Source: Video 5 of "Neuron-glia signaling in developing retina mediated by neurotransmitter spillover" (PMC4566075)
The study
The authors use two-photon imaging of isolated whole-mount mouse retinas, with whole-cell recordings from retinal ganglion cells, to ask whether and how Müller glial cells respond to retinal waves, the spontaneous activity that spreads across the retina before eye opening.

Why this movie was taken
It is part of the test of whether extracellular glutamate reaches Müller cell membranes. A wild-type mouse was injected in the eye at P4 with a virus (ShH10-CMV-iGluSnFR) that puts the membrane-bound glutamate sensor iGluSnFR in Müller cells (green, brighter when more glutamate reaches the membrane). The retina is P11. Left panel: control; right panel: with 25 µM DL-TBOA, a glutamate uptake blocker. The plane is presumably the inner plexiform layer, where the paper imaged these signals. Scale bars 20 µm. The paper's imaging rate was 0.74 or 1.7 frames per second; which applies here is not stated, and no clock is printed.

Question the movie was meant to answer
Does the glutamate signal on Müller cells change over time at P11, where and how often, and does it differ between control and uptake blocker?

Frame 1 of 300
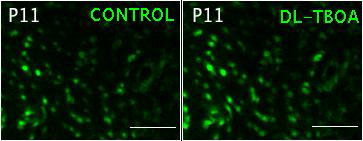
Müller glia span the whole thickness of the retina, so an optical section that is presumably in the inner plexiform layer cuts their stalks and side branches crosswise. Each bright spot is probably one such process with iGluSnFR on its membrane, and the short curved streaks are probably branches running within the plane. The faint ring may be glial membrane wrapped around a vessel or a cell body. Spots differ in brightness, which may reflect how much sensor each cell carries as much as local glutamate.

At P11, other work shows that retinal waves are driven by glutamate from bipolar cells. Some of it escapes the synapses, and transporters, chiefly GLAST on Müller cells, clear it. The sensor asks whether that spillover reaches the glia; DL-TBOA slows clearance, so waves should produce larger, longer or more frequent signals.

For now the glia show only a resting pattern, with no wave identifiable from one frame. The same arrangement of processes recurs in both conditions, so the same cells can be compared. The processes look somewhat brighter in DL-TBOA, which could mean raised ambient glutamate or an event in progress, but a difference in focus or display scaling could do the same.

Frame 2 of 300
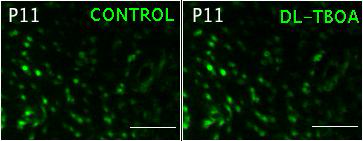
Glutamate is leaving the Müller processes in DL-TBOA. Stalks, in-plane branches and the faint ring lose about a fifth of their brightness in a single step, by nearly the same fraction everywhere and without moving, while the control processes change by only about 2%. One step lasts roughly 0.6 or 1.4 s, depending on the imaging rate. iGluSnFR itself releases glutamate in well under a second, so a fall on this scale probably follows the glutamate at the glial surface, at the tail of a release event already under way when the clip began. Uptake would be slowed but not abolished by 25 µM DL-TBOA, and diffusion would help.

The drop is far larger than the control's frame-to-frame change, so noise is an unlikely cause; a focus change is harder to exclude from one step. It weakens one earlier reading: part of the extra brightness in DL-TBOA was transient, so steadily raised ambient glutamate or fixed display scaling cannot explain all of it. No wave can be identified yet in either condition.

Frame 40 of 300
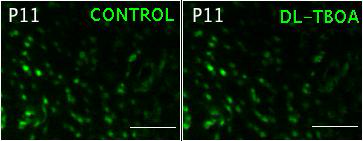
The Müller processes in DL-TBOA finish losing glutamate early, rest, then receive one weak local pulse. The opening fade is essentially over by frame 4 (about 2 or 4 s) and involves stalks, in-plane branches and ring alike, without any front crossing the field. This fits the tail of a glutamate transient that began before the clip; bleaching would more likely keep dimming steadily.

Once settled, the glia in DL-TBOA look no brighter than in control, which argues against raised ambient glutamate, though display scaling limits that comparison. From about frame 25 the ring side lifts, to roughly a third above rest at its edge by frame 28, while the far stalks gain less than a tenth; all is back to rest by 31. Such a graded rise in stationary processes probably means that bipolar terminals near the ring released a little glutamate that the partly blocked transporters did not catch. It comes about 27 frames (16 or 36 s) after the opening event.

Control glia hold steady throughout these 38 frames (about 22 or 51 s). In other work, successive waves are separated by about 60 s of silence (PMC4861735), so this could simply be a gap between waves.

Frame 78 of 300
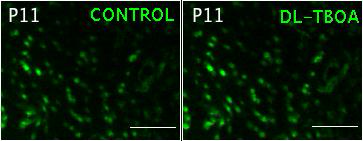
Glutamate now reaches the Müller glia in three surges when uptake is blocked. The first brightens the lower middle processes at frame 58, takes in the whole field including the ring at 59, and is nearly gone by 61. In the second, the ring side and centre lead at frame 71 and the far stalks peak at 72, about half again above rest, while the ring is already fading; all are at rest by 74. The third is local: at frame 77 the ring and its neighbours gain more than 80% while the far stalks gain less than a tenth, and by 78 it is fading.

The processes stay in place and their timing differs across the field, which argues against a focus change. The order at 71–72 suggests bipolar release sweeping away from the ring, as in a retinal wave; the third surge probably reflects release that stayed near the ring. The surges are 13 and then 5 frames apart (8 or 18 s, then 3 or 7 s). In other work, each glutamatergic wave contains 2–5 bursts, with about 60 s of silence between waves (PMC4861735), so these may be bursts within one bout.

Control glia show no comparable rise, perhaps because transporters clear the spillover, or because no wave passed. The repeats strengthen the reading of the opening fade as a transient's tail.

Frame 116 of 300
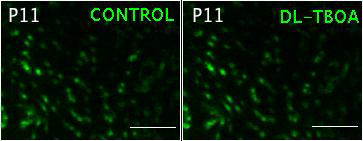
Glutamate leaves the Müller processes in DL-TBOA as the ring-side surge ends, with ring and stalks at rest by frame 80, within about 1 or 3 s. Clearance therefore still works, presumably through diffusion and the transporters that 25 µM TBOA leaves free. A weaker rise follows near frame 91, when the ring side gains about a quarter, the centre less and the far stalks under a tenth, then fades by about 95. It is small, but its graded spread across stationary processes makes local release near the ring the likeliest cause. It is the fourth surge in about 33 frames (19 or 45 s), which fits bursts grouped into bouts.

The glia then stay near rest for about 20 frames (12 or 27 s), perhaps because the bipolar cell network is refractory between bouts. By frame 116 several stalks look more elongated and the ring is broken up, suggesting a slight tissue or focus shift, so slow dimming there is not safe evidence of falling glutamate.

Control glia show no surge. They dim together by roughly 12–16% at frame 95 and partly recover within a few frames; because every region falls alike and outlines are changing, focus is likelier than glutamate.

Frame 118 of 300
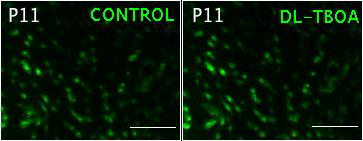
Glutamate is starting to reach the Müller processes again in DL-TBOA. They are unchanged or slightly dimmer at frame 117, then brighten together at frame 118 by about 10–20%, the ring side as much as the far stalks and the lower cluster. The stalks keep their elongated shapes and positions across this step, so the shift suspected at frame 116 does not readily explain it.

A rise within one frame (roughly 0.6 or 1.4 s) would suit near-synchronous release from many bipolar terminals, with spillover reaching the glia faster than the partly blocked transporters can remove it. The step is several times the usual frame-to-frame change, so it is unlikely to be flicker. It would be a surge about 27 frames (16 or 36 s) after the weak one at 91, ending the quiet gap. Because every part of the field rises alike, no direction of spread can be read.

Control glia stay at rest.

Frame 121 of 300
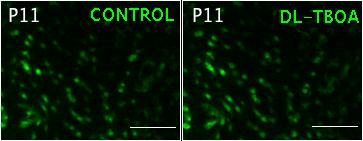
Glutamate reaches Müller processes across the whole DL-TBOA field in one brief surge, confirming the rise at frame 118. Stalks, in-plane branches and the ring peak together at frame 119, about 65–85% above rest, have lost more than half of that at 120 on the ring side and nearly half on the far side, and are near rest by 121, roughly 1 or 3 s after the peak. The processes keep their positions, so a sideways shift cannot explain it.

Near-synchrony is what a wave would give here: the field is only about 80 µm wide, and glutamatergic waves are estimated to travel at 150–200 µm/s (PMC4861735), crossing it within a frame. It also means that the one-frame delay across the field at 71–72 is slow for such a wave if the imaging rate is the lower one, and only somewhat slow if it is the higher.

The quick fall suggests release ended abruptly, and that diffusion plus residual uptake still clear glutamate within seconds. Control glia again show no surge, which fits intact transporters limiting spillover, though the two recordings need not have sampled the same waves.

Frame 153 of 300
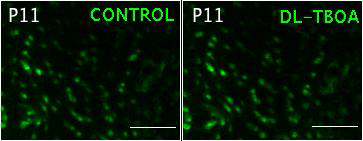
Müller processes in DL-TBOA are back at rest by frame 122, leaving no clear glutamate tail after the frame 119 surge: the far stalks and ring side are already at or slightly below their earlier level. Any glutamate lingering between the processes is therefore gone within about 2 or 4 s of the peak, which means that diffusion and the unblocked transporters still clear it well.

A local surge follows. At frame 141 the ring and its neighbours gain about 45% and the centre next to them a third, while the far stalks barely change; half remains at 142 and almost none by 143. The processes do not move, and brightening confined to one side argues against focus, so bipolar terminals near the ring probably released on their own. It comes 22 frames (13 or 30 s) after the last surge. By frame 153 the lower part of the ring side is lifting slightly again, perhaps the start of another.

Control glia show no surge. Their ring side lifts by about 14% at frame 145 for one frame only; it is above the usual flicker and could be a trace of spillover, but one frame cannot settle it.

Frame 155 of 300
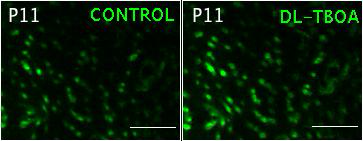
Glutamate sweeps across the Müller processes in DL-TBOA, starting on the ring side. At frame 154 the ring, its neighbouring stalks and the central and lower in-plane branches brighten, by up to 80%, while the far stalks change little. One frame later those far stalks and the lower cluster rise to about half above rest as the ring fades. Opposite changes in stationary processes argue strongly against a focus shift.

The surge covers roughly 50 µm in about one frame, or very roughly 40 or 90 µm/s depending on the imaging rate. With such coarse sampling, this is compatible with a glutamatergic wave, in which bipolar terminals release in sequence across the retina. It is the clearest sign of propagation so far, and runs in the same direction as the surge at 71–72. The ring's quick dimming suggests that local release was brief and that diffusion plus residual uptake soon removed much of the glutamate.

This surge comes about 13 frames (8 or 18 s) after the local one at 141, and about 35 frames (21 or 47 s) after the last surge to fill the field. Control glia stay at rest.

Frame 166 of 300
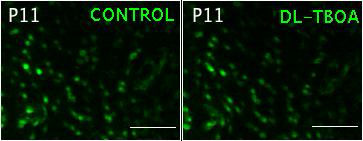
Müller processes in DL-TBOA lose the glutamate from the frame 155 surge. The ring side is mostly cleared at 156 while the far stalks are still bright; those have dimmed clearly by 157 and are close to rest by 159, about 2 or 5 s after their peak. This fall in place, in the order of arrival, suggests that bipolar release stopped and that diffusion plus the unblocked transporters cleared the spillover.

Two small pulses then reach the ring side. At frame 161 it lifts by nearly a fifth, and at 164 the processes at its outer edge gain about a third for a single frame while the far stalks stay at rest; all are at rest by 166. Both exceed the usual flicker and are confined to stationary processes on one side, so brief local release there is likelier than a focus change, though each is too short to show spread.

In control, the tissue around the ring opens into longer streaks and a curved branch emerges in the lower cluster, while overall brightness creeps up by about a tenth over several frames. Since outlines change with it, a slight focus shift is likelier than glutamate arriving.

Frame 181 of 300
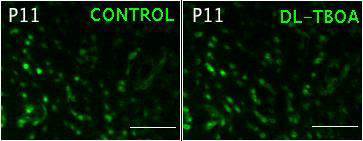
Glutamate reaches the Müller processes in DL-TBOA again after a quiet gap, and it arrives first on the ring side. From frame 166 to 179 (about 8 or 18 s) stalks, branches and ring show only flicker. By frame 181 the stalks beside the ring, the ring itself and the upper central stalks have brightened clearly and kept their positions, while the far stalks and lower cluster barely change.

Such a patchy rise within two frames (roughly 1 or 3 s) is hard to explain by focus. It probably reflects bipolar terminals releasing near the ring, with spillover outpacing the partly blocked transporters. The frame 154 surge also began on this side, so another wave may be entering; if so, the far stalks should brighten next. The gap between these two onsets is about 27 frames (16 or 36 s), within the range of earlier intervals.

Control glia stay at rest. Their newly visible curved branch persists at steady brightness, which supports a focus shift rather than glutamate.

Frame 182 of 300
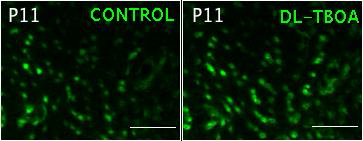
Glutamate keeps building up on the Müller processes in DL-TBOA, and the surge now takes in the middle of the field. The ring and the paired stalks beside it double their resting brightness, and the central and lower in-plane branches gain more than half, while the far stalks and the lower cluster rise by only about a fifth. All of these processes hold their positions, and the gain is graded across the field, so a focus change is an unlikely cause.

Bipolar terminals near the ring are probably still releasing, or their glutamate is lingering because the transporters are partly blocked. The ring took two frames to build up at 153–154 as well, so this slow start may be how a release event looks when it begins just before a frame. The spread toward the centre, with a first small rise on the far side, partly bears out the frame 181 prediction of an entering wave, but a local release that is simply growing, with its glutamate thinning out with distance, remains possible.

Control glia show no rise.

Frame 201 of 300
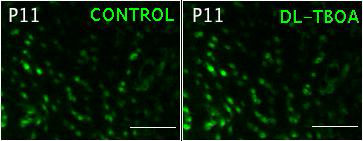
Müller processes in DL-TBOA lose the glutamate from the frame 182 surge quickly. At 183 the ring side has dropped to about 40% above rest while the far stalks reach their own, much smaller peak of less than 30%; by 185 (roughly 2 or 4 s after the main peak) nearly all is gone. The surge therefore did reach the far side about a frame late but strongly weakened, which suggests that release faded as it spread, or that mainly diffusing spillover arrived there.

Brief local pulses follow on the ring side: about a quarter above rest near frame 195, and nearly a third at its outer edge at 199. They are above flicker but too short to show spread. At 201 every part of the field lifts by a fifth at once, stalks and lower cluster included, so a new surge is probably starting.

Control glia show no surge, but two one-frame lifts stand out: the far stalks by about a tenth at 197, and the ring side by 13–16% at 201. They could be traces of spillover, yet outlines are also drifting, with the curved branch fading, so I leave them open.

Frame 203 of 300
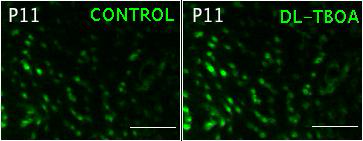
Glutamate reaches Müller processes across the whole DL-TBOA field in another brief surge, growing from the lift at frame 201 to a peak at 202. The far stalks, lower cluster and in-plane branches gain about 80% and the ring side nearly doubles, all in place, as at frame 119. By 203 everything is falling together: the ring side keeps about a third of its gain and the far stalks about half, so all parts sit at a similar level, roughly 40% above rest.

Bipolar terminals throughout the field probably released almost together, as expected if a wave crossed it within one frame. The slightly faster fall near the ring could mean that the wave reached it first, as at frame 154, but release may simply have been stronger there or clearance slower on the far side. Either way, partial uptake and diffusion are already removing the spillover.

This peak follows the frame 182 surge by about 20 frames (12 or 27 s), so surges keep recurring under uptake block. Control glia show no surge; the small lift of their ring side at 201 is gone at 202.

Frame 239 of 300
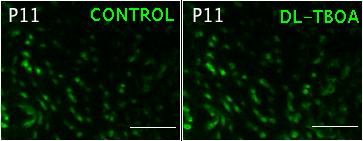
Glutamate leaves the Müller processes in DL-TBOA after the frame 202 surge, then comes back in a separate, smaller one. By frame 205 (about 2 or 4 s after the peak) the whole field is close to rest. At 206 the processes at the ring-side edge gain about a third for one frame, and at 209 the ring side rises to more than half above rest, the centre by a third and the far stalks by only 15%; it is fading at 210 and gone by 212. Full clearance between the two means that this was new release, strongest near the ring, 7 frames (4 or 9 s) after the last, as two bursts of one bout would be.

The field then stays near rest through 238 (about 15 or 35 s), so diffusion and residual uptake still restore the baseline.

At 239 the paired stalks, the lower part of the ring side and a nearby lower branch brighten by about a third, probably a new surge entering on that side. The ring has become a patch and the lower cluster has opened into curved branches over the preceding frames, so focus drift changes outlines but does not explain a one-frame rise.

Control glia show similar outline changes and a lasting dimming of about a tenth near 212, but no surge.

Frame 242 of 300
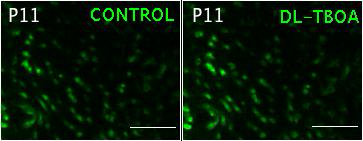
Glutamate sweeps across the Müller processes in DL-TBOA from the ring side to the far side, confirming the surge suspected at frame 239. At 240 the ring patch and its paired stalks reach their peak, about 90% above rest, and the in-plane branches, far stalks and lower cluster join in. At 241 the ring side is already fading while the far stalks brighten further and the lower cluster stays bright. By 242 the ring side is back at rest, while the far stalks are fading but still about a quarter above theirs. The processes hold their shapes throughout, so focus drift may explain the altered outlines at 239 but not this sequence.

Peaks about 50 µm apart are offset by roughly one frame, as at 154 and in the same direction, which fits a wave of bipolar-terminal release. Partial uptake and diffusion then probably clear each place in turn. The gap since the frame 209 surge is about 31 frames (18 or 42 s). Control glia show no rise.

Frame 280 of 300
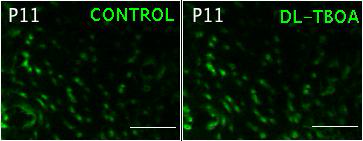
Müller processes in DL-TBOA clear the frame 240 surge at once and, after a pause, receive several new ones. The far stalks are near rest by frame 243–244 and the field stays low through 260 (about 10 or 23 s), sinking only a few per cent, which drift or bleaching could cause.

At 262 the ring side rises by about half, and at 263 the far stalks reach over 40% as the ring edge fades; all is at rest by 266. This is another sweep away from the ring, 23 frames (14 or 31 s) after the last. At 269 the ring side alone gains about half. At 272 a weak rise appears in the far stalks first, about 30%, and at 273 in the upper ring side, so release can probably also start away from the ring, although two separate local events would look the same. At 280 the lower ring side lifts by about a third, perhaps another onset. Surges 263, 269 and 272 are only 3–6 frames apart (2–4 or 4–8 s), like bursts within one bout of bipolar release.

The processes stay in place at each rise, though outlines keep drifting slowly. Control glia show no surge; their outlines change with steady brightness, suggesting drift rather than glutamate.

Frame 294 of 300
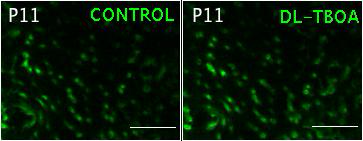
Glutamate surges onto the Müller processes in DL-TBOA again by frame 294, and it arrives first on the ring side. The lower part of that side starts to lift at 293, and at 294 the ring patch, the paired stalks and the processes below them have gained up to half, while the far stalks gain only about a tenth. One of the paired stalks shows a bright rim, as expected for a sensor on the membrane. All hold their positions, so a wave is probably entering from there, as at 154 and 240.

The rise at 280 was a small surge of its own: the ring side peaks at 281, about 40% above its earlier rest, with the lower part leading, while the far stalks gain about a tenth. It relaxes over three or four frames (about 2 or 5 s), somewhat more slowly than the others, and the field is at rest from 285 to 292. Its peak precedes this new onset by about 13 frames (8 or 18 s).

Control glia are at rest until 293. At 294 their ring side lifts by about 10%, above the usual flicker; it could be the first sign of spillover with uptake intact, but one frame is not enough.

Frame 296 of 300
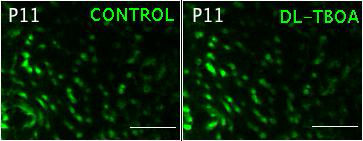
Glutamate now crosses the Müller processes in both conditions. In DL-TBOA the surge that entered on the ring side fills the field at 295, with the ring side and centre about 80% above rest. By 296 the ring side has fallen to under 30% while the far stalks and lower cluster reach their peak, about 64%. All hold their positions, so focus cannot explain this. The direction matches 154 and 240, and the far side follows by a frame or less.

Control glia show their first clear surge. At 295 the ring and its neighbours rise by about 50–65% while the far stalks gain only a tenth; at 296 the far stalks and lower cluster gain about 50% as the ring side begins to fall. Roughly 50 µm in one frame is very roughly 40 or 90 µm/s, similar to the sweeps under uptake block. Spillover from bipolar terminals therefore probably can reach Müller membranes even with transporters working, at a size within the range seen in DL-TBOA.

The near-matching timing is probably a coincidence of two separate recordings. Leakage between the two panels is unlikely, because control stayed flat during the equally large DL-TBOA surges at 119 and 202.

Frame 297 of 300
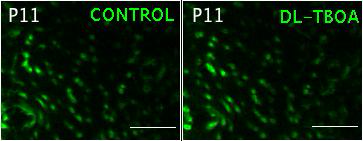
Glutamate is leaving the Müller processes in both conditions, the ring side ahead of the far side. One frame (roughly 0.6 or 1.4 s) after the far stalks peaked in DL-TBOA, they and the lower cluster have lost half of their gain, standing about 30% above rest, while the paired stalks and ring patch are down to about 15%. Every region falls without moving, as expected once a wave has passed and bipolar terminals here have probably stopped releasing.

Control glia follow the same course. Their far stalks drop from about 50% to 25% above rest and their ring side from about 40% to 8%, so the surge at 295–296 was brief and cleared in its order of arrival. Its rise and fall at different times in different places, with outlines unchanged, supports real glutamate rather than a focus or brightness artefact. At this sampling, control glia lose their signal about as fast as those under uptake block, so the block by 25 µM DL-TBOA does not visibly slow this single clearance, although a difference of less than a frame would not show, and sensor binding can itself delay uptake (PMC7255799).

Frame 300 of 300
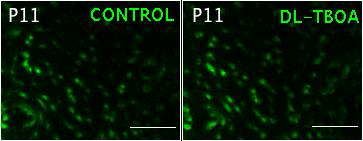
Müller processes return to rest in both conditions as the last surge ends. In DL-TBOA the far stalks keep fading through 299, while the lower ring side holds about a fifth above rest at 298 before falling; by 300 all regions are within a tenth of rest, about 3 or 7 s after the peak. Control glia are near rest by 298–299, about a frame or two sooner on the ring side. Release has probably stopped, leaving diffusion and transport to clear the spillover, and the slightly longer tail in DL-TBOA would suit slowed uptake, but it is one event and small.

Over the clip, uptake-blocked glia received 11 clear surges and the tail of one more at the start, irregularly spaced, with about ten weaker, mostly ring-side pulses between them. Several swept away from the ring, two filled the field almost at once and one stayed on the ring side. Control glia received one clear surge, at 295–296, with three doubtful one-frame lifts. Spillover thus can reach Müller membranes with uptake intact, but far less often than under DL-TBOA. Waves were not independently recorded here, so how much of the difference is poorer clearance and how much is more frequent release stays open.

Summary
Müller glia thread their processes through the retina's synaptic layers, where glutamate escaping from synapses can reach their iGluSnFR-bearing membranes. In other work, bipolar cells drive waves at this age and transporters, mainly on Müller glia at maturity, limit the spread of glutamate (PMC4861735). With uptake blocked here, the processes brightened in 11 clear surges over 300 frames (roughly 3 or 7 min, depending on imaging rate), peaking near frames 59, 72, 77, 119, 155, 182, 202, 209, 240, 263 and 295, after the tail of one already under way at frame 1. Each raised the field by about 35–85% on average. Two reached the whole field almost at once (119, 202), several moved from the ring side to the far side (71–72, 154–155, 240–241, 262–263, 294–296), and one stayed mainly on the ring side (77). About ten weaker pulses, mostly near the ring, came between them. Most of the signal fell within two to four frames, so diffusion and the remaining uptake still cleared glutamate. Control processes stayed near rest until one clear surge at 295–296, about 50% above rest, which also swept from the ring side to the far side. Slow changes of outline in both recordings are most likely focus drift.

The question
Yes, the signal changes over time, and the conditions differ mainly in how often. In DL-TBOA clear surges come every 5–58 frames (about 3–34 or 7–78 s) on stalks, branches and the ring, often strongest on the ring side. Frames 70–78, 118–121, 153–157, 201–212, 239–242, 261–266 and 293–297 show it best. In control there is one surge (294–298), with doubtful one-frame lifts at 145, 197 and 201. Its size lies within the range seen in DL-TBOA, and it fades about as fast at this sampling. Glutamate spillover therefore can reach Müller membranes with uptake intact, but rarely here. Blocked uptake may let more events reach the glia, make release itself more frequent, or both. In the companion recording with the sensor on neurons, control also shows a few events (two clear and one weak in 190 frames) and DL-TBOA shows many more, which suggests that release frequency changes too. Waves were not recorded in this clip, there is one field per condition, and display scaling is unknown.

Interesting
1. Most moving surges crossed from the ring side to the far side, in control as in DL-TBOA, at very roughly 40–80 or 90–180 µm/s. Only the weak event at 272–273 seemed to run the other way. Waves may often arrive from one direction in this piece of retina. I am confident of the main direction, less so of speed. Faster imaging over a wider field would test this.

2. Some release stayed local: at 77, 141 and 269 the ring side gained about 45–85% while the far stalks gained a tenth or less. A wave may stop at a boundary, or small groups of bipolar terminals may release alone. My confidence that these are local is high, in the cause low. Bipolar-terminal calcium imaging with paired ganglion cell recordings would separate these.

3. Surges often came in close groups, such as 59, 72 and 77, 202 and 209, or 263, 269 and 272. This resembles the 2–5 bursts per glutamatergic wave known from other work (PMC4861735). Confidence is moderate; paired ganglion cell recordings would show whether each surge matches a burst.

4. Curved processes outline a dark round space in the lower cluster, most clearly in control in the later frames. Müller membrane may wrap a cell body or vessel there. The shape is clear, but its identity is a guess, and its appearance probably reflects drift rather than glial movement. Repeated z-stacks with vessel and neuronal labels would decide.

